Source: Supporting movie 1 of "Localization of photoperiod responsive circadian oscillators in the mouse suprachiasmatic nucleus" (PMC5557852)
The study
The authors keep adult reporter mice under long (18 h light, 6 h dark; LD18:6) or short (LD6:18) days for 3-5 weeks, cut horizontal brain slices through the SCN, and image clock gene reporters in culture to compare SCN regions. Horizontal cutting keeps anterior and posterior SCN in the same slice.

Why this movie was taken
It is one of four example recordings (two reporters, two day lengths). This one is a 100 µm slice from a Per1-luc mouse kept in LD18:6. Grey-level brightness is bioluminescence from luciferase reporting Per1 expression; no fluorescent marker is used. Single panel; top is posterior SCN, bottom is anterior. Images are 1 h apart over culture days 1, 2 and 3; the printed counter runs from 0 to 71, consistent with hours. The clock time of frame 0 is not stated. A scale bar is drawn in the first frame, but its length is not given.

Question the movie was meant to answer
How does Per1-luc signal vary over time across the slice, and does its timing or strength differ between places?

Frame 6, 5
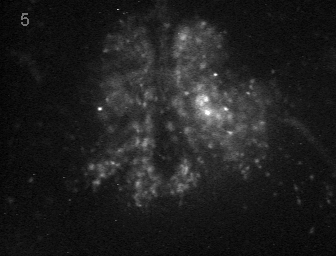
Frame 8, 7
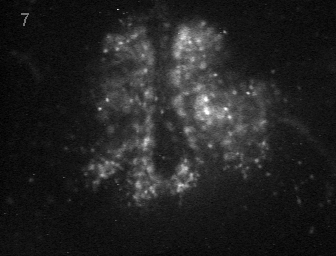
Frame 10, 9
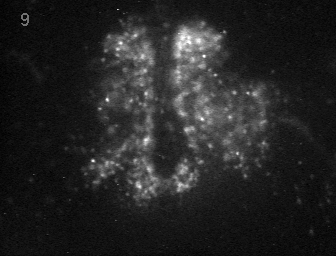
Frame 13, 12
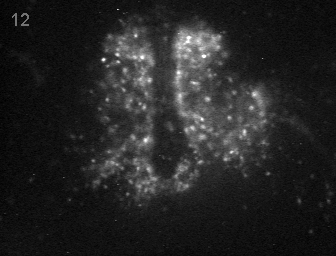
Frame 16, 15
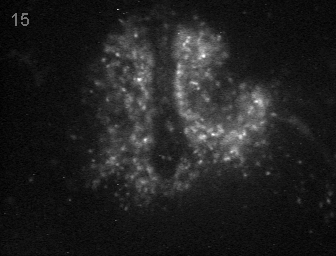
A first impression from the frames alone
The main phase axis runs from centre to lateral rim, not simply from anterior to posterior. Seen: the core crests near hours 6, 30-31 and 54. Anterior ventricular and posterior cells crest within a few hours of each other (about hours 9-12 and 33-35). The anterior-lateral crescent crests near hours 16-18 and 42-43, with a weak third crest near 63-65. Two anterior groups therefore differ by more hours than the anterior ventricular and posterior groups do. Inference: a box drawn as 'anterior' would mix early ventricular cells with late crescent cells, so an anterior-posterior comparison could hide or distort a centre-rim organisation. Other work reports that long days move SCN core and shell by different amounts, which fits an early centre, but no marker here shows that this centre is the VIP core.

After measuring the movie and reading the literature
Brain clock: early centre, late outer rim
In a brain-clock slice from a mouse kept in long summer-like days, a small central patch peaks about 11 hours before the front-outer rim, which the source paper already maps, tests statistically and stains.

The SCN is the brain's daily clock. In this long-day Per1 slice its parts do not peak together. In the brighter right nucleus a central patch crests at 6.1 and 31.2 h, the anterior tip beside the ventricle at 8.4 and 33.4 h, the posterior tissue at 10.3 and 34.7 h, and the anterior and lateral crescent at about 17 and 42 h. Two anterior groups thus differ by 8-9 h, whereas tip and posterior differ by less than 2 h. The observation is correct. The third crescent crest is weak, at 61-64 h. Local drift is at most 1.4 px at matched phases, with a working control, and there are no repeated frames.

The interpretation is only partly right, and its main test came out against it. If the axis ran from centre to rim, distance from the centre should predict phase. It explains 9% and 18% of variance in the right nucleus on days 1 and 2, less than medio-lateral position (19% and 28%), and 4% and 0% in the left. Adding a discrete centre patch to position raises the right nucleus to 46% and 59%. The better description is an early patch inside a late, lopsided ring, plus an intermediate posterior end.

The early patch goes with day length. The centre leads its surrounding ring by more than 1 h on both days in 4 of 4 long-day nuclei and 0 of 4 short-day nuclei. That is one slice per condition. The lead is smaller in the left nucleus and shrinks by day 2 in PER2. Peptide identity, light as the cause, and mechanism were not tested here.

The source paper already reports this. Its abstract names an open ring, a posterior end and a central oval. Figure 3b plots what looks like this same slice, and Figure 3f-g stains VIP, AVP, GRP and retinal input. Figure 4 gives averaged maps for both day lengths, and Supplementary Figure 2 shows the early centre in 5 of 5 long-day slices. The mixed anterior box is met by the bimodal histograms of Figure 2 and Supplementary Figure 1. Darkness removes the central advance. Evans and colleagues earlier showed unequal core and shell shifts in long days.

What remains is small: the early anterior tip, outside regions A-D, is plotted but not discussed. It also leads the rim in short days, and may simply border the SCN. The finding is real, explained and published.

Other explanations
1. Plain anterior-posterior gradient as the sole account in long days, 3%. For: the posterior precedes the rim. Against: R2 0.07 and 0.13 right, 0.00 and 0.08 left, and both early tip and late crescent are anterior. It is the better description in Per1 short days (0.35-0.47).
2. Smooth radial wave from the centre, 5%. For: distance beats AP slightly in the right nucleus, and the centre leads. Against: lateral position does better, and it fails in the left nucleus.
3. Artefact (drift, focus, culture startup, display scaling), under 3%. For: deformation on day 3, and slicing can shift phase. Against: small local drift with a working control, two successive days, boxes in the same frames about 11 h apart, five published slices.
4. The early anterior ventricular cells lie outside regions A-D, about 50%. For: the antero-medial projection is unlabelled black in Fig. 3e and outside the template in Supplementary Fig. 2a. Against: the dashed SCN margin in Fig. 3b includes part of it. If true, the 'mixed anterior box' argument rests on centre plus crescent, which still mix.

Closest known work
PMC5557852 (source, opened and read): nearest. Same reporter, photoperiod, regions, timing and staining. Left over: only my predictor comparison, which is method detail, and the undiscussed tip.
PMC4489020 (Evans 2015, passages opened): PER2::LUC in LD20:4, core advanced about 12 h and shell about 3 h. Same idea of unequal shifts; different reporter, and no horizontal ring map in the passages read.
PMC9578605 (Morimoto 2022, passages opened): rat Per2-dLuc horizontal slices, wave caudal to rostral and medial to lateral. Shares a late rostro-lateral area; no long-day early centre in the passages read; cites the source's map.
PMC3017566 and PMC6867713: abstracts only.
Inagaki et al. 2007 PNAS: not opened; cited by the source as the coronal predecessor with two anterior clusters.

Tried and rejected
- Distance from centre as the main predictor: weak in the right nucleus, nil or reversed in the left, 0.00-0.14 in PER2 long days. In short days it has the opposite sign (centre-side later) in 4 of 4 nuclei.
- A mirrored right-hand centre for the left nucleus was unfair, so it was replaced by a hand-placed centre; the result stayed negative.
- Day-3 timing: window peak picking catches the falling day-2 tail (51-52 h); prominence peaks give weak 61 and 64 h crests.
- PER2 long-day lateral rim: 4.8-5.5 h behind centre on day 1 but 1.6-1.9 h on day 2, so the gap is not stable.
- Saturation, repeats and drift.
- Boxes and lobe limits were drawn by eye; pixels are spatially correlated, so R2 values are descriptive, not significance tests.

